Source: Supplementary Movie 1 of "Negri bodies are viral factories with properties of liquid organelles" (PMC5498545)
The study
Rabies virus forms inclusions called Negri bodies in the cytoplasm of infected cells, where viral transcription and replication take place. The authors film infected cells to investigate the physical nature and dynamics of these inclusions.

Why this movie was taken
It is part of the basic live description of Negri bodies, with no drug or shock. BSR cells (a clone of BHK-21 hamster kidney cells) were infected with rCVSN2C-P-mCherry, a recombinant rabies virus whose phosphoprotein P is fused to mCherry. Bright signal reports P-mCherry, which is concentrated in Negri bodies and also present in the cytosol; smaller P-positive dots can occur, and nothing in the frames labels which spot is which. Single greyscale panel, widefield epifluorescence, 63x objective, 37 °C; the plain grey side bands are padding. 30 frames, 10 s apart. The printed clock gives time post infection, from 15:00:00 to 15:04:50 (h:min:s). Scale bar 5 µm.

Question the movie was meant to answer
How do the P-mCherry-labelled inclusions look and behave over about five minutes, individually and in relation to one another?

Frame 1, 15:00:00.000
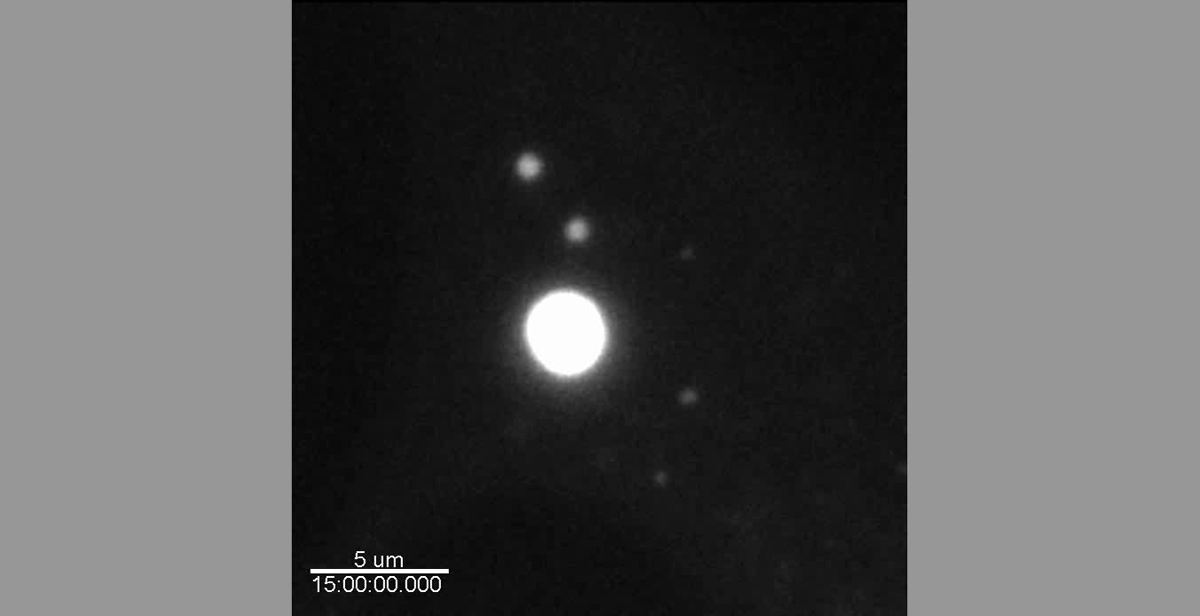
Fifteen hours into infection, this BSR cell has gathered much of its P-mCherry into one large, nearly round Negri body about 3 µm across, with two bodies of under a micrometre close by and a few fainter dots further off. Rabies virus copies and transcribes its RNA inside such inclusions. The genome is wrapped in nucleoprotein N, and P links the polymerase L to that template and also chaperones newly made N, so an inclusion keeps template, enzyme and building blocks together without a known need for an enclosing membrane at this stage of infection.

The cytosol carries only a dim P signal, so P is strongly concentrated in the inclusions. A large rounded region about 4 µm from the big body is dimmer still, probably the nucleus, which places this virus factory in the nearby cytoplasm. The large body is saturated, which hides any internal structure and may exaggerate its width. Its smooth outline, about 7% longer than wide, is near what surface tension would give a liquid body, but a compact solid aggregate could also look round in a single image. The small spots may be young Negri bodies; the faintest could instead be viral nucleocapsids carrying P, and P alone cannot separate these.

The test is behaviour: whether the bodies move, deform, and on contact fuse and relax to a sphere, or merely stick. For now, the nearest small body lies nearly 2 µm from the large one's edge.

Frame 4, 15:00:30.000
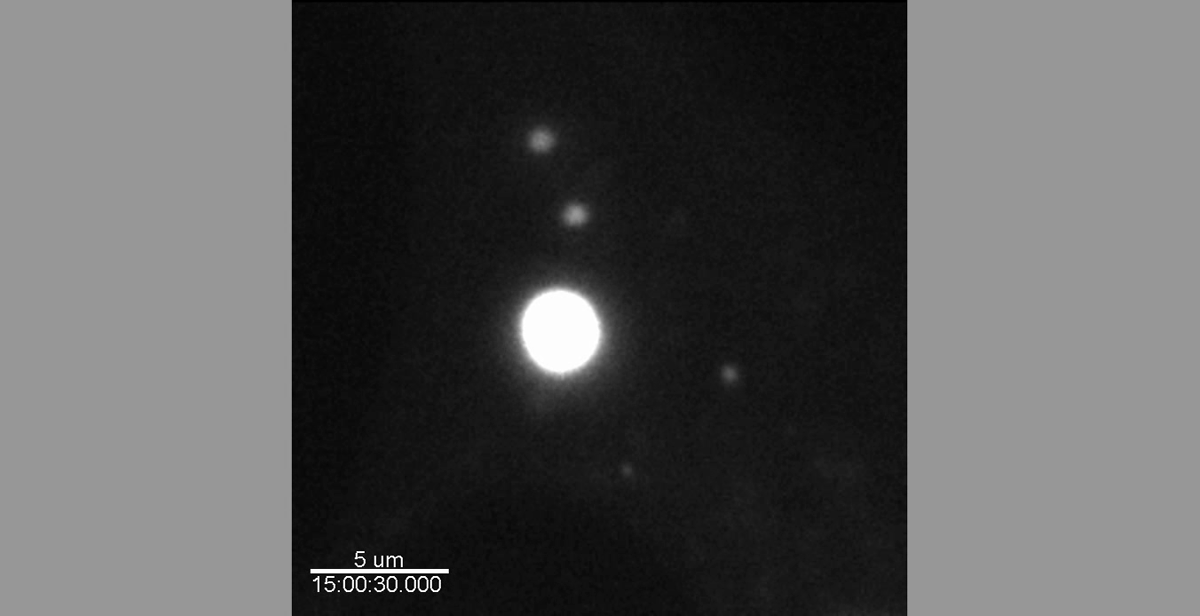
The inclusions are mobile in the cytoplasm, and the smaller ones travel further. In 30 s the large Negri body shifts only about 0.2 µm and keeps its rounded outline, while the two small bodies move roughly 0.6 and 1 µm and two fainter dots 1.3 to 1.7 µm. Their directions differ, so stage drift cannot explain this. Greater viscous drag and crowding would hold back a large body, but two endpoints cannot separate random jostling from transport.

The dot beside the large body moves steadily outward in uneven steps, the fastest about 1 µm in 10 s. Motors could do this, since rabies nucleocapsids are reported to be carried along microtubules (PMC9767369), but diffusion or cytoplasmic flow remains possible. A fainter P-positive particle on the nuclear side does the opposite: it draws in from about 2 to about 1.3 µm from the large body's edge, where it blends with the glow.

The nearest small body has moved away, widening its gap from the large one to about 2.2 µm. No contact or fusion between the inclusions is visible, so liquid behaviour remains untested. Fading of small dots probably reflects movement out of focus, as one partly recovers, rather than loss of P.

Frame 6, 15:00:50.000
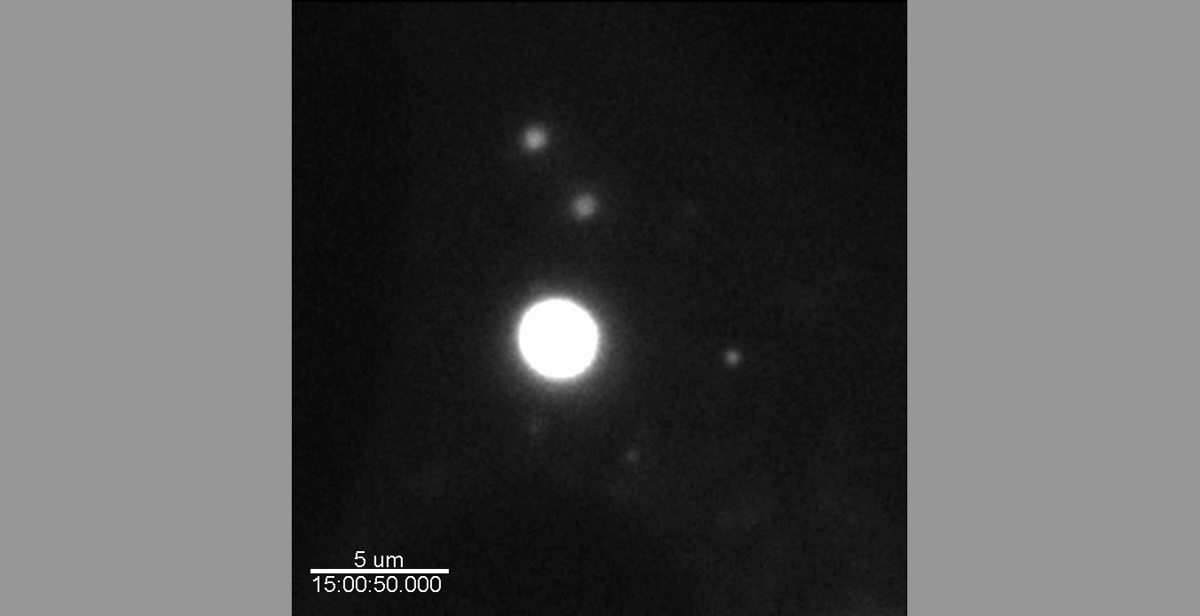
The large Negri body stays compact but is not quite a circle. Its length exceeds its width by about 5 to 7% throughout, and the long axis swings by roughly 25°. A slightly uneven body turning in the cytoplasm would do this, and so would a liquid one squeezed in changing directions, so the shape does not yet show rounding under surface tension.

The smaller bodies move in changing directions: the outer one advances about 0.3 µm and then doubles back, and the dot roughly 6 µm to the side turns between steps of 0.4 to 0.6 µm. Such reversals fit jostling in a crowded, active cytoplasm better than sustained one-way transport, though motors can also reverse.

The nearest small body drifts away while the large one moves about 0.3 µm the other way, widening their gap to nearly 3 µm; the two small bodies stay about 3 µm apart. The faint P-positive particle on the nuclear side separates from the large body's glow again, lying about 1.7 µm from its edge by the end. Because it had already been seen outside before it came close, it more likely passed by, perhaps at another depth, than was released by the inclusion.

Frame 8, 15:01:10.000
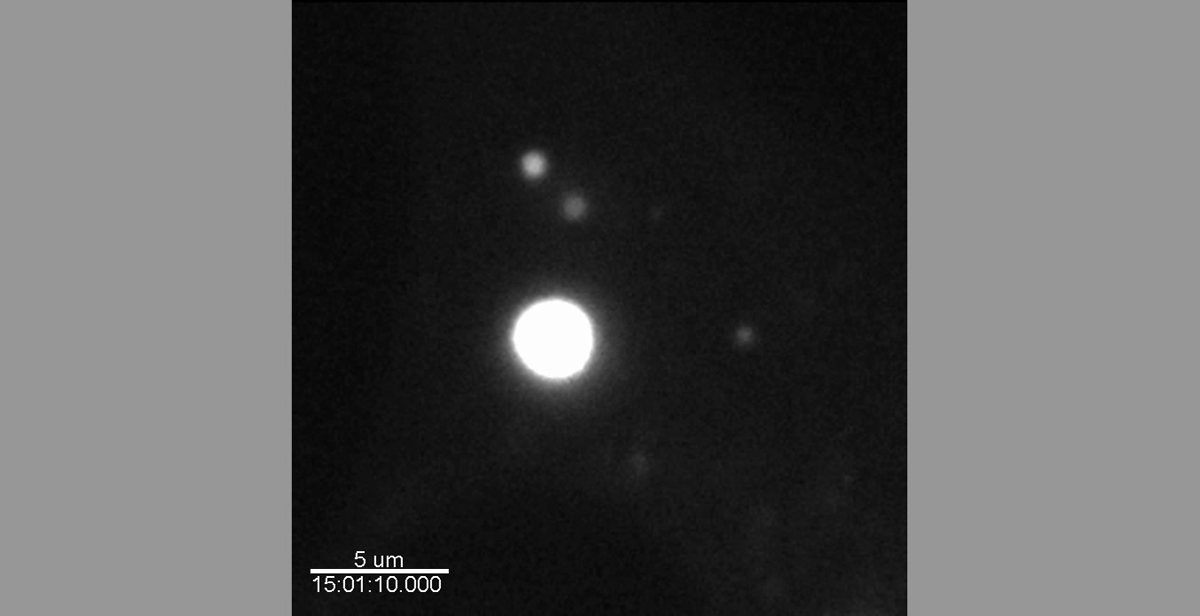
The two small Negri bodies are now approaching each other, mainly because the outer one moves toward the large body in two successive steps of about 0.5 to 0.6 µm. The inner one shifts only about 0.4 µm, so their centre-to-centre distance falls from 3.0 to 2.6 to 2.1 µm. Two steps inward are too few to show directed transport: diffusion, cytoplasmic flow or motors could all produce them, and no attraction between the bodies need be involved.

The outer body brightens as the inner one dims. Exchange of P in 20 s is possible, but different positions in depth explain it more simply, so their true separation may exceed 2.1 µm. A dot to the side moves about 0.9 µm and blurs, also fitting movement in depth.

The large body shifts only about 0.2 µm but changes shape: at 15:01:00 it is about 8% longer than wide along a diagonal, and 10 s later only about 3%, with the same average radius. A soft inclusion squeezed and then released would recover like this, although an uneven body tilting is not excluded. The faint particle on its nuclear side spreads and is no longer distinct, probably out of focus. No contact or fusion has occurred.

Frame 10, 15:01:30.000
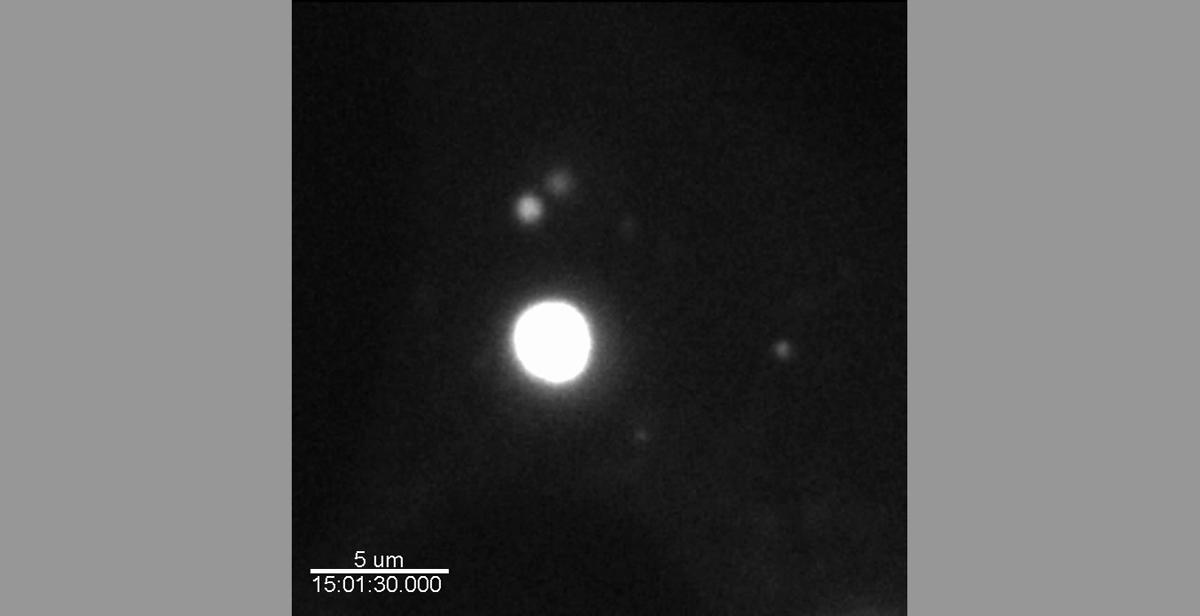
The two small Negri bodies pass close to each other and exchange places without touching. The brighter one travels about 1.1 and then 0.5 µm toward the large body, while the dimmer one retreats by about 0.7 and 0.3 µm. Their centres come from 2.1 to 1.4 µm apart, but both stay separate. The dimmer one's blur suggests it lies at another depth, so this near miss says nothing about whether they can fuse.

The brighter body has now made four successive inward steps, strengthening the case for directed movement, though diffusion can produce short runs. The other's opposite motion argues against uniform cytoplasmic flow carrying both; local flow or motors remain possible. The side dot meanwhile moves about 1.5 µm away from the large body, so there is no general gathering toward it.

The large body barely moves but elongates again, to about 7% longer than wide, and its long axis then turns by about 25°. Repeated squeezing of a liquid would fit, as would a slightly uneven solid turning.

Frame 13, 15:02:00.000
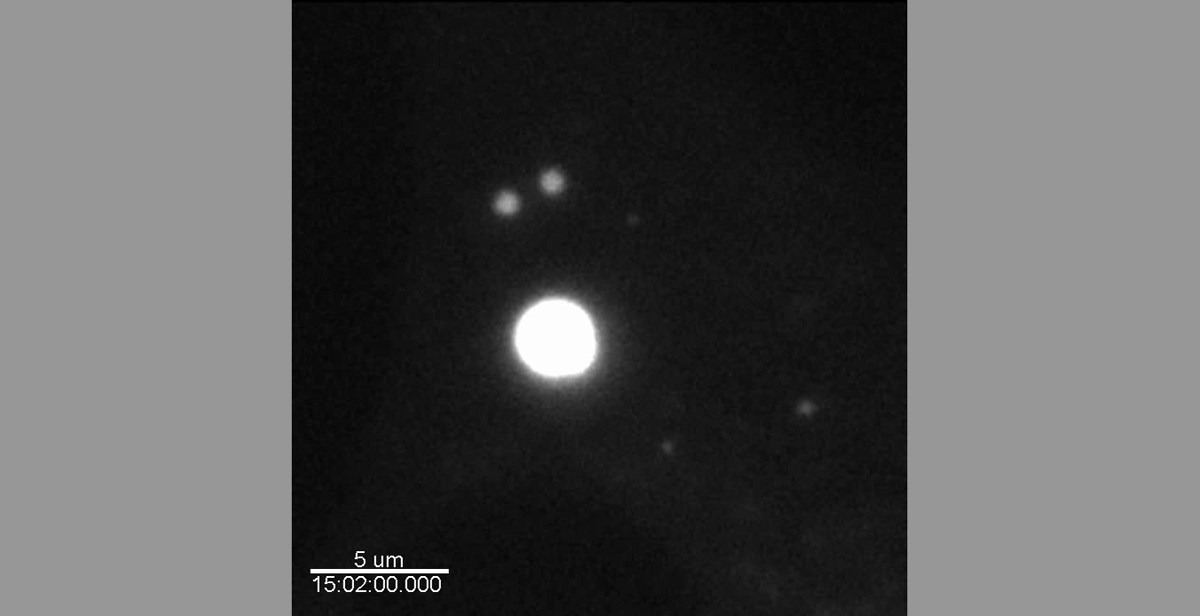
The two small Negri bodies drift apart without fusing: their centres close to about 1.3 µm, then separate to 1.8 µm. The dimmer one sharpens and brightens until it nearly matches its neighbour, which supports the idea that it had been at another depth. The brighter one's inward run has ended; it turns sideways and ends slightly farther from the large body, weakening the case for directed transport toward it.

The faint dots move in bursts. The side dot jumps about 1.7 µm in 10 s, then slows to 0.2 to 0.7 µm per step, while another near the large body barely moves before a 1 µm step outward. Such stop-and-go motion could reflect intermittent motor transport or local flow, though diffusion remains possible.

The large body keeps about the same elongation, 6 to 7%, while its long axis turns by nearly 40°, and a blunt corner appears on the side facing away from the two small bodies. The turning axis alone could be a rotating, slightly uneven body. The new corner suggests that the outline also deforms, but rotation or an unresolved particle at its edge could mimic it.

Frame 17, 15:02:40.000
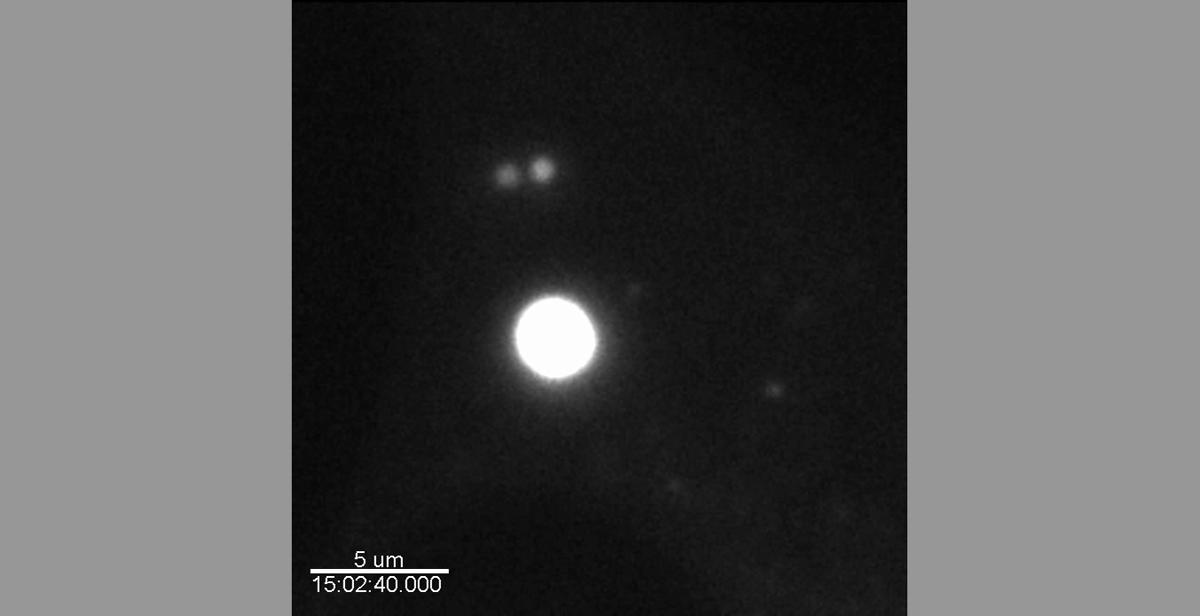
The large Negri body loses its blunt corner and becomes rounder, as a liquid inclusion would under surface tension. The corner, facing away from the two small bodies, persists for about 20 s and then fades, and elongation falls from about 7% to 3% by 15:02:30. It rises again to nearly 5% along another diagonal by the end, so the rounding is incomplete. A solid rotating its uneven side out of view, or a particle leaving its edge, remains possible.

The two small bodies make another close pass without fusing. The formerly brighter one moves outward about 1.5 µm in 30 s, then partly turns back, while its partner reverses direction. Their centre spacing goes from 1.8 to 1.5, 1.7 and finally 1.3 µm. Their brightness diverges again but in the opposite sense, the once dimmer body now being the brighter. Such a swap fits the pair changing depth, so they may not be in true contact.

One faint dot nears the large body by almost 2 µm, though it is lost briefly, and the side dot also moves closer. Another moves about 2.3 µm toward the nucleus in the last 20 s. These opposing paths argue against general attraction and fit local flow or transport superimposed on diffusion.

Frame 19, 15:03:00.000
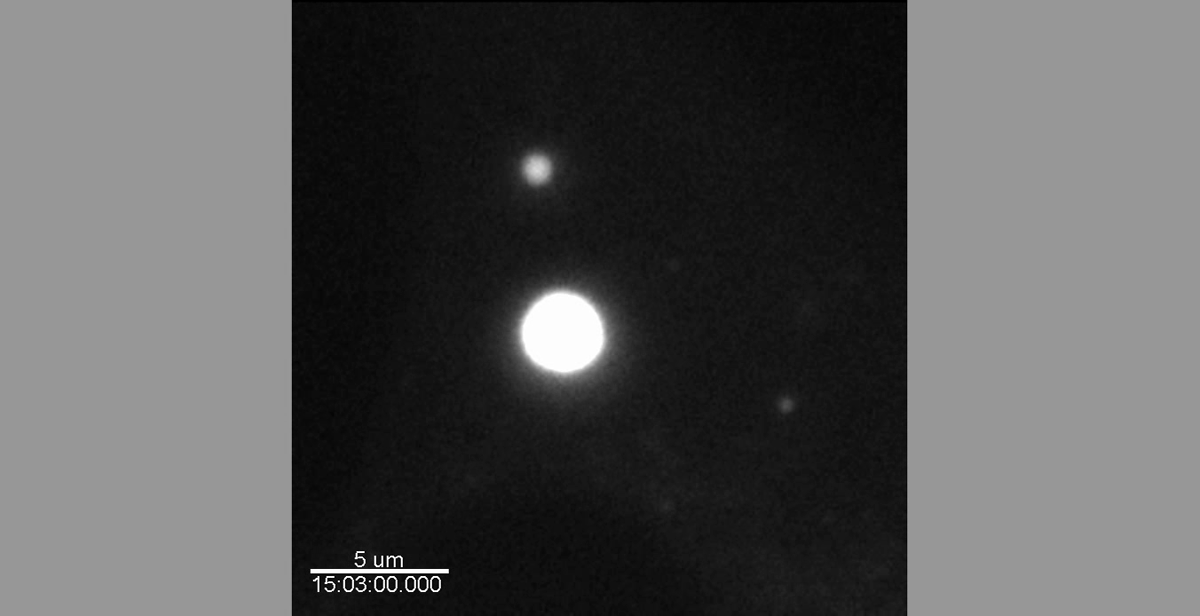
The two small Negri bodies appear to fuse, the first contact in this movie that tests their physical state. Their centres were 1.3 µm apart. Within 10 s they become one slightly elongated body lying between their former positions, and 10 s later it is round, brighter and broader than either partner. Two liquid droplets would do this, surface tension pulling the joined mass into a sphere, whereas rigid aggregates would probably have stayed a doublet. P should mix readily, but tagged N inside Negri bodies did not recover after bleaching (PMC9767369), so N and its RNA may mix more slowly. The apparent diameter grows by about a quarter, what pooled volumes predict, though blur makes this approximate. The total P signal first equals the pair's sum just before; its later rise is probably a return to focus.

One body passing above the other could look similar, since they differed in focus before. Fusion predicts that they now stay single; overlap predicts that they separate again.

The large body rounds to within about 3% of circular and shifts about 0.3 µm. The dot that had come close to it moves outward about 1.7 µm, so this is still not a general gathering, and chance encounter could have joined the pair.

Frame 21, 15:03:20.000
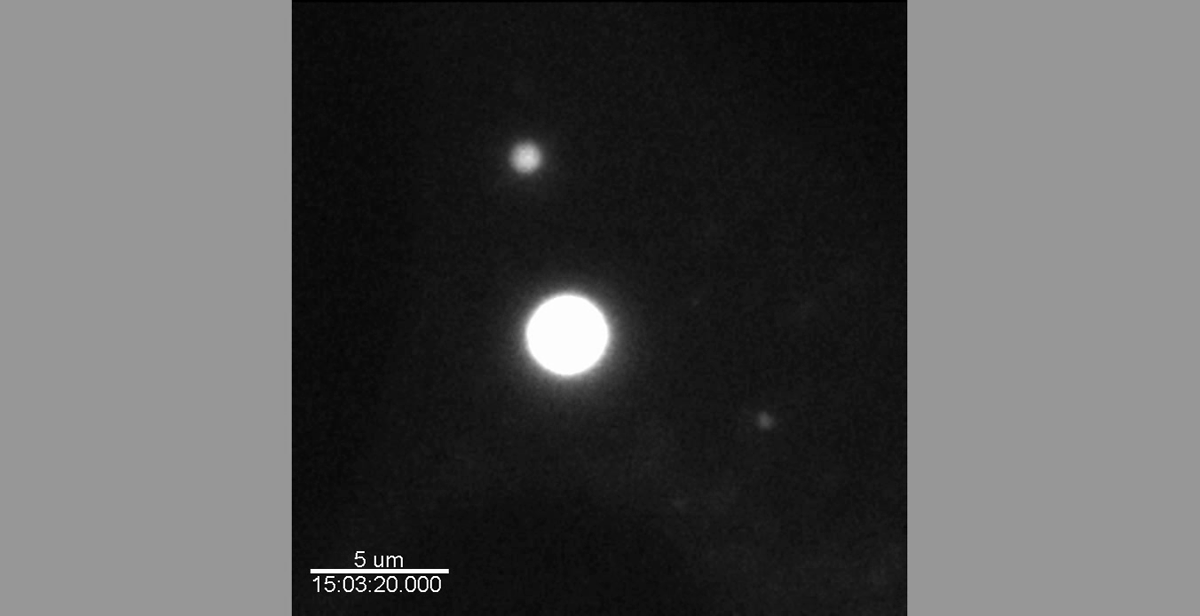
The joined Negri body behaves as a single object, which supports fusion of the two small bodies. It moves about 0.6 µm in two steps, first sideways and then away from the large body, while staying round and bright with no partner re-emerging. Two bodies merely overlapping in depth would have had to travel together, which is unlikely given their earlier independent paths, although a tightly stuck pair aligned along the viewing axis remains possible. Rounding within about 10 s, with the shape then held for 20 s, fits a liquid at rest under surface tension, its P probably now pooled.

The large body stays nearly round and shifts about 0.2 µm, so the gap between the two inclusions widens by about 0.6 µm. The side dot meanwhile approaches the large body by about 0.7 µm, mostly in the second step. The inclusions' mobility still brings them together and apart without a general pull toward the largest one.

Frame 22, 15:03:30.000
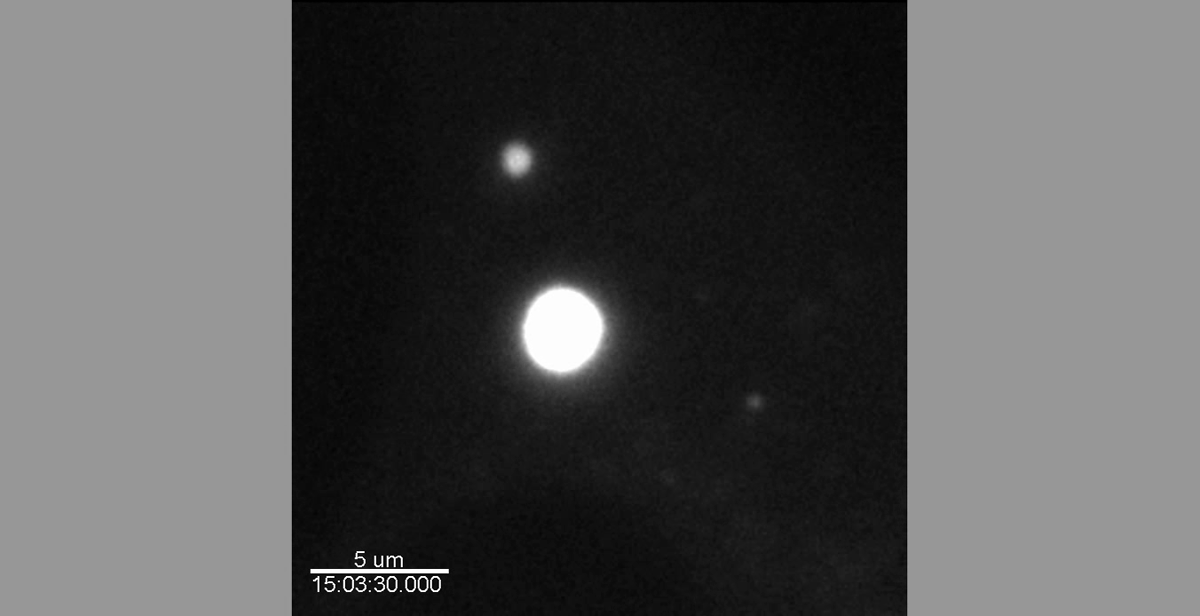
The large Negri body deforms again: in 10 s it goes from nearly circular to about 5% taller than wide. It narrows as it lengthens, so its projected area hardly changes, as expected of a liquid inclusion briefly squeezed or stretched by its surroundings. Cytoskeletal or organelle movement nearby could supply that force, though no source is visible. A simple brightening or defocus would probably have changed both dimensions together, but an uneven solid turning could still mimic this.

The joined body also becomes slightly elongated in the same direction. Shared cytoplasmic stress could stretch both, but so could a brief imaging distortion, so the shape change is only modest evidence for fluidity. No second centre reappears in the joined body, which keeps supporting fusion.

It moves about 0.3 µm and the large body about 0.2 µm along different paths, while the faint side dot travels about 0.8 µm, mostly past the large body rather than toward it. The inclusions remain well separated.

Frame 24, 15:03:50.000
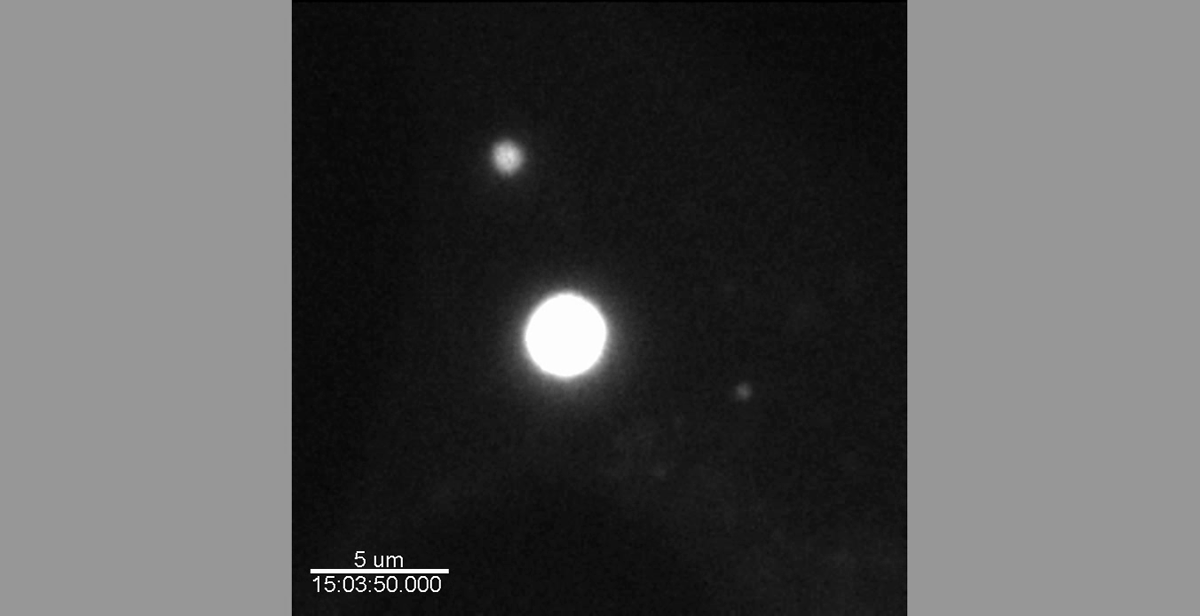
The large Negri body stretches further and then springs back toward round, as a soft liquid inclusion would when a passing force lets go. Its height exceeds its width by about 6% at first, then by about 10% with a slightly tapered end facing away from the joined body, and 10 s later by only about 3%. Projected area stays within a few percent, so the body seems to change shape rather than volume. Cytoskeletal or organelle movement could supply the push, with surface tension restoring the outline. A turning solid is harder to reconcile with these repeated departures and returns, but the saturated edge leaves it possible, as does a particle briefly overlapping the tapered end.

The joined body stays single about 50 s after the pair met, further supporting fusion. It drifts about 0.35 µm away while the large body moves about 0.2 µm the other way. The side dot moves about 0.7 µm closer to the large body in two similar steps, still too few to show directed transport.

